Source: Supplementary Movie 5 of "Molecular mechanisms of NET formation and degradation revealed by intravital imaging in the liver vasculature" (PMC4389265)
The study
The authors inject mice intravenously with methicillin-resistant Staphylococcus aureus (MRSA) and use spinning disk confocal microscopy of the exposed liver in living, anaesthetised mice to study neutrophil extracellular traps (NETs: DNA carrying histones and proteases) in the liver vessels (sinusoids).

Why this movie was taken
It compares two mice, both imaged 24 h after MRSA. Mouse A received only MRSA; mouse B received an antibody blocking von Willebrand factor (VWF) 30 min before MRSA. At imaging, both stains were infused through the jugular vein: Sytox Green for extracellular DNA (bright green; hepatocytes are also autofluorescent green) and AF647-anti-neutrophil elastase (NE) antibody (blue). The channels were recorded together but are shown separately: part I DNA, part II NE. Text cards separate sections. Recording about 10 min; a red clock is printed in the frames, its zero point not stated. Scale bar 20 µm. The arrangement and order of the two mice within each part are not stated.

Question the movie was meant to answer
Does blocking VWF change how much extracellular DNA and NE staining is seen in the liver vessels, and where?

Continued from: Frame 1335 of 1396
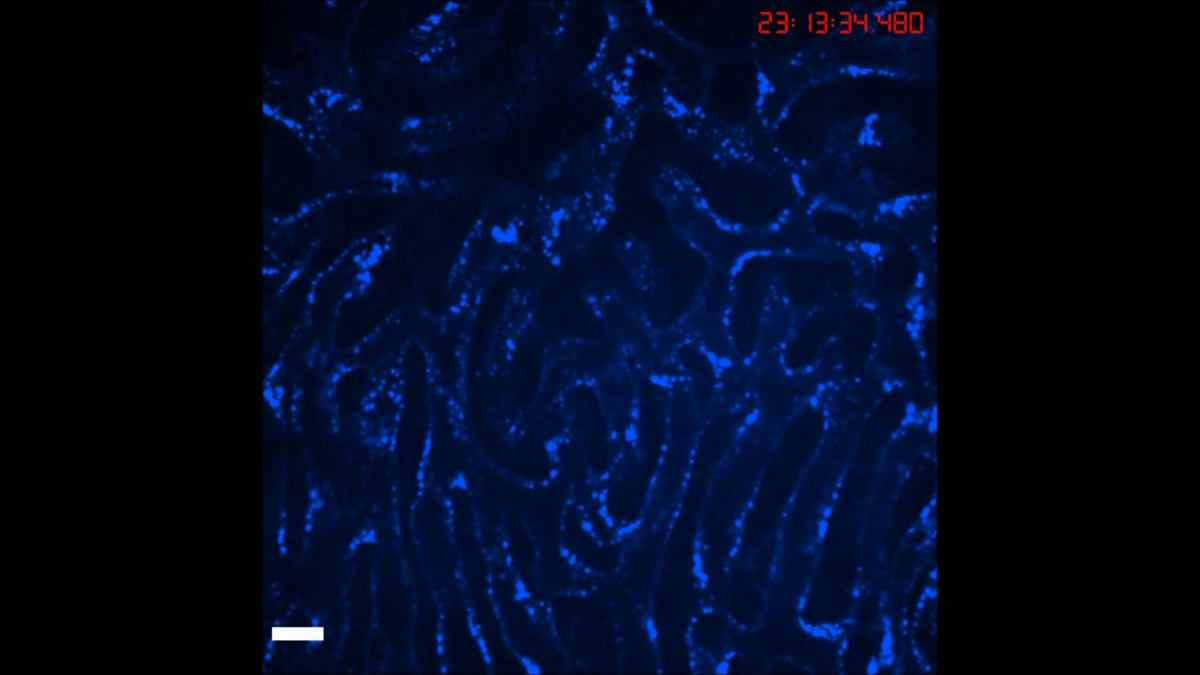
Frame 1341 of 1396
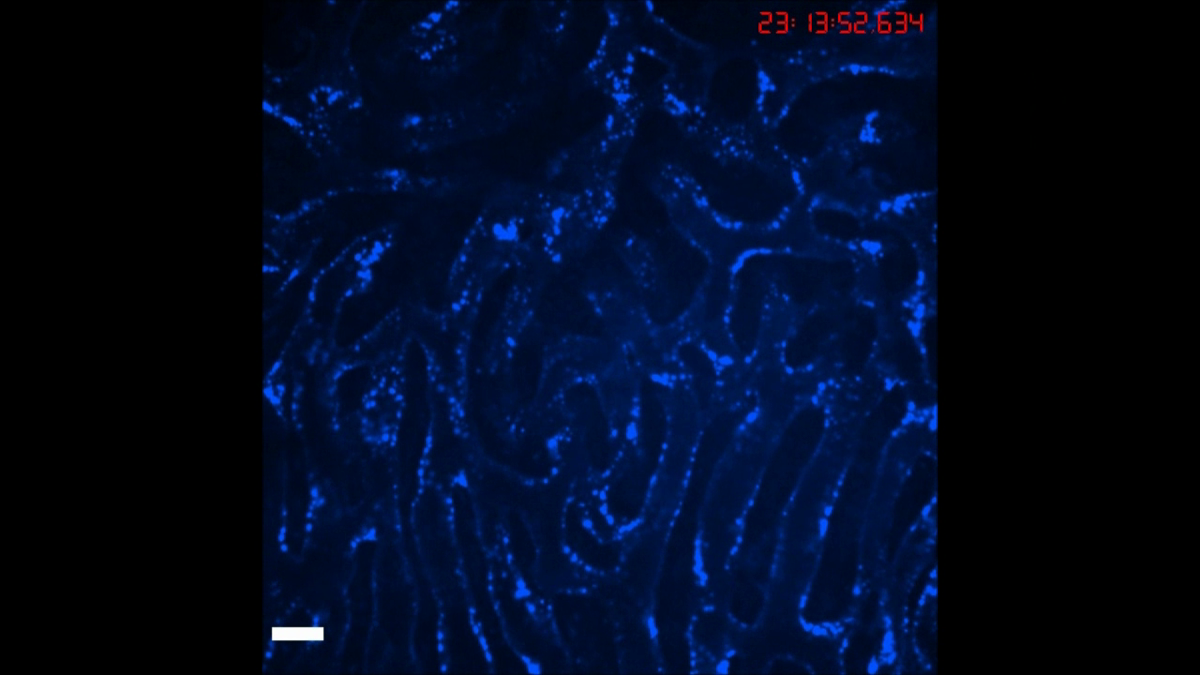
Mouse B's sinusoids hold nearly all their NE-antibody beads and dense patches over these 18 s, with no sign of new NE release or of bound material being carried off. Some granules, including a group beside a rounded hepatocyte plate, dim about 6 s in and then return in the same places. That reversal fits a brief depth change from breathing or focus, and it supports reading the earlier loosening of patches the same way.

The faint haze stays in the channels and looks slightly stronger in the middle of the field even where the bead pattern has returned. This makes labelled antibody in the plasma somewhat more likely than a focus effect. It remains uneven, probably because perfusion or depth differs between vessels.

The residual NE signal is therefore stably held despite VWF blockade, by VWF-independent binding or inside cells. This short interval cannot separate the two.

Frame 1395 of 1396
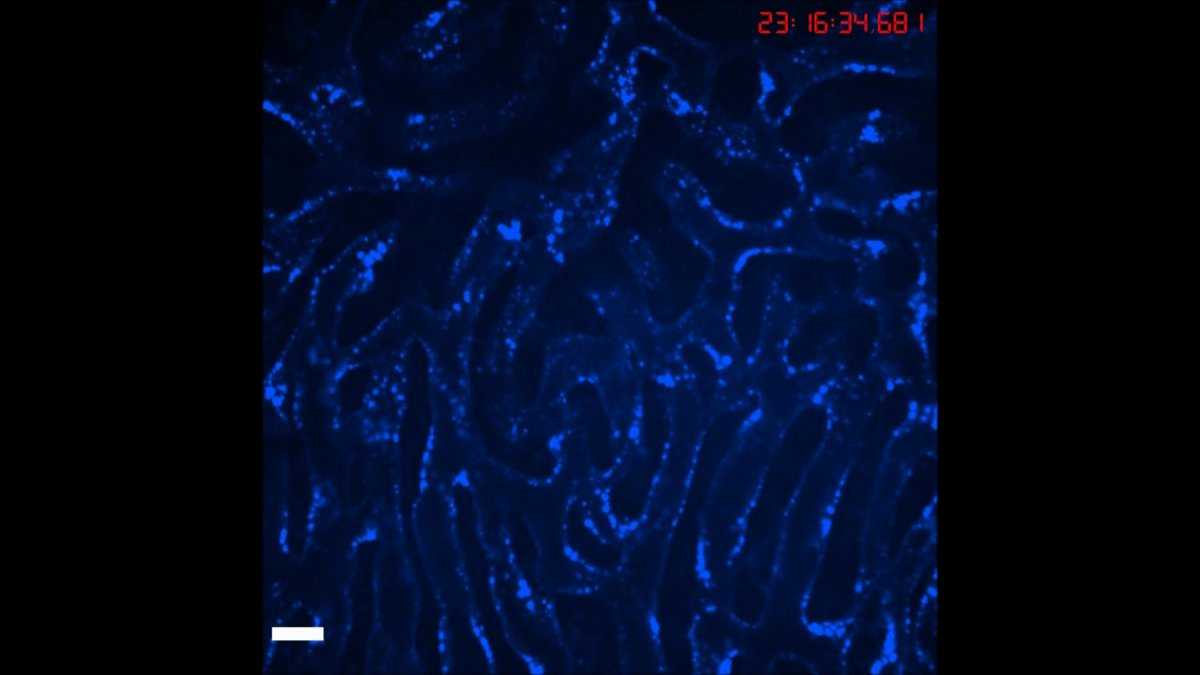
Mouse B's sinusoids hold their remaining NE-antibody signal for another 2 min 40 s. Wall beads and most dense patches stay in place, and no new deposits build up. The granule group beside the rounded hepatocyte plate ends dimmer and sparser, but neighbouring beads shift appearance too, so slow depth drift is likelier than NE detaching.

The faint haze stays in the channels without a clear fall, as expected for antibody still in the plasma, which blood clears far more slowly than small dyes. The beads do not visibly gain from it, so there is little sign of continuing binding or uptake.

Across both channels, VWF blockade goes with the absence of a vessel-filling DNA plug and with fewer dense NE patches, while fine wall-associated NE signal persists. This fits VWF helping bulky NETs accumulate or stay attached, but one field per mouse at 24 h cannot separate weaker anchoring from less NET release or fewer neutrophils.

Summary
Liver sinusoids carry slow-flowing blood past endothelium and Kupffer cells, where neutrophils can lodge and release NETs; VWF is a proposed tether. Both mice were a day into MRSA infection, so the movie mostly reveals existing deposits. In mouse A (MRSA alone), Sytox first lit the vessels at about 22:34:24 and within about 35 s showed granular plugs and a smooth wall lining, too fast and widespread for fresh NET release. By 22:38:41 the lining had lost nearly half its contrast; the plugs stayed in place, as anchored DNA would, though saturation hides how much dye they lost. NE antibody was already bound as beads and dense patches, which held position through 22:38:53 and lost only about a tenth of their contrast. In mouse B (VWF blocked), Sytox arrived at about 23:13:22–23:13:28. By 23:16:34 it showed thin, uneven lining, some beaded walls and a few compact bodies, but no plug. NE beads persisted with fewer, smaller dense patches. Dark hepatocyte nuclei after dye arrival suggest intact membranes in both fields.

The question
Largely, for these two fields. With VWF blocked, sinusoids show less dense extracellular DNA: mouse A has vessel-filling plugs of several hundred µm² and widespread wall staining (frames 504, 660), whereas mouse B has mainly thin lining, strongest on one side, and no dense patch much above 100 µm² (846, 915). NE is also reduced: it still lines the walls in both mice, but bright NE covers about 5–6% of mouse B's field against 12–16% of mouse A's, with about 8–13 patches over 50 µm² against about 40 (1317, 1395; 1008, 1212). This fits VWF helping bulky NETs accumulate or stay on vessel walls. One field per mouse, possible differences in dye and antibody dose, depth and lobule region prevent a firm conclusion. The movie cannot separate weaker anchoring from less NET release. It shows no neutrophils, but a review of this model reports unchanged neutrophil recruitment after VWF blockade (PMC7738460).

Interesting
1. NE and DNA match imperfectly. In mouse A, NE lies on DNA-stained walls about four times as often as elsewhere, yet the main plug is only partly NE-positive and its brightest mass nearly lacks NE (660, 1212). NE may bind walls independently or outlast its DNA; in the companion DNase movie, NE stays in place on the walls while DNA fades. High confidence in the mismatch, low in the cause here. Test: histone staining and DNase at 24 h in both mice.

2. NE signal forms separate beads in both mice and survives VWF blockade. In the companion movie at 4 h, histone H2A.X forms almost the same beads, which favours NET remnants, but sinusoidal endothelium takes up immune complexes (PMC2410242) and may have internalised antibody complexes of both. Low to moderate confidence in uptake. Test: isotype-control antibody, NE-deficient mice, and endothelial and Kupffer cell markers.

3. The smooth Sytox lining faded in mouse A but not in mouse B. About three minutes after dye arrival, mouse A's had lost some 40% of its contrast while mouse B's was still rising slightly, so shorter observation does not explain it. Slower or continuing infusion in mouse B, local flow, or a thin DNA coat could. Low confidence in the cause. Test: uninfected mice, DNase, a plasma tracer and a timed bolus.

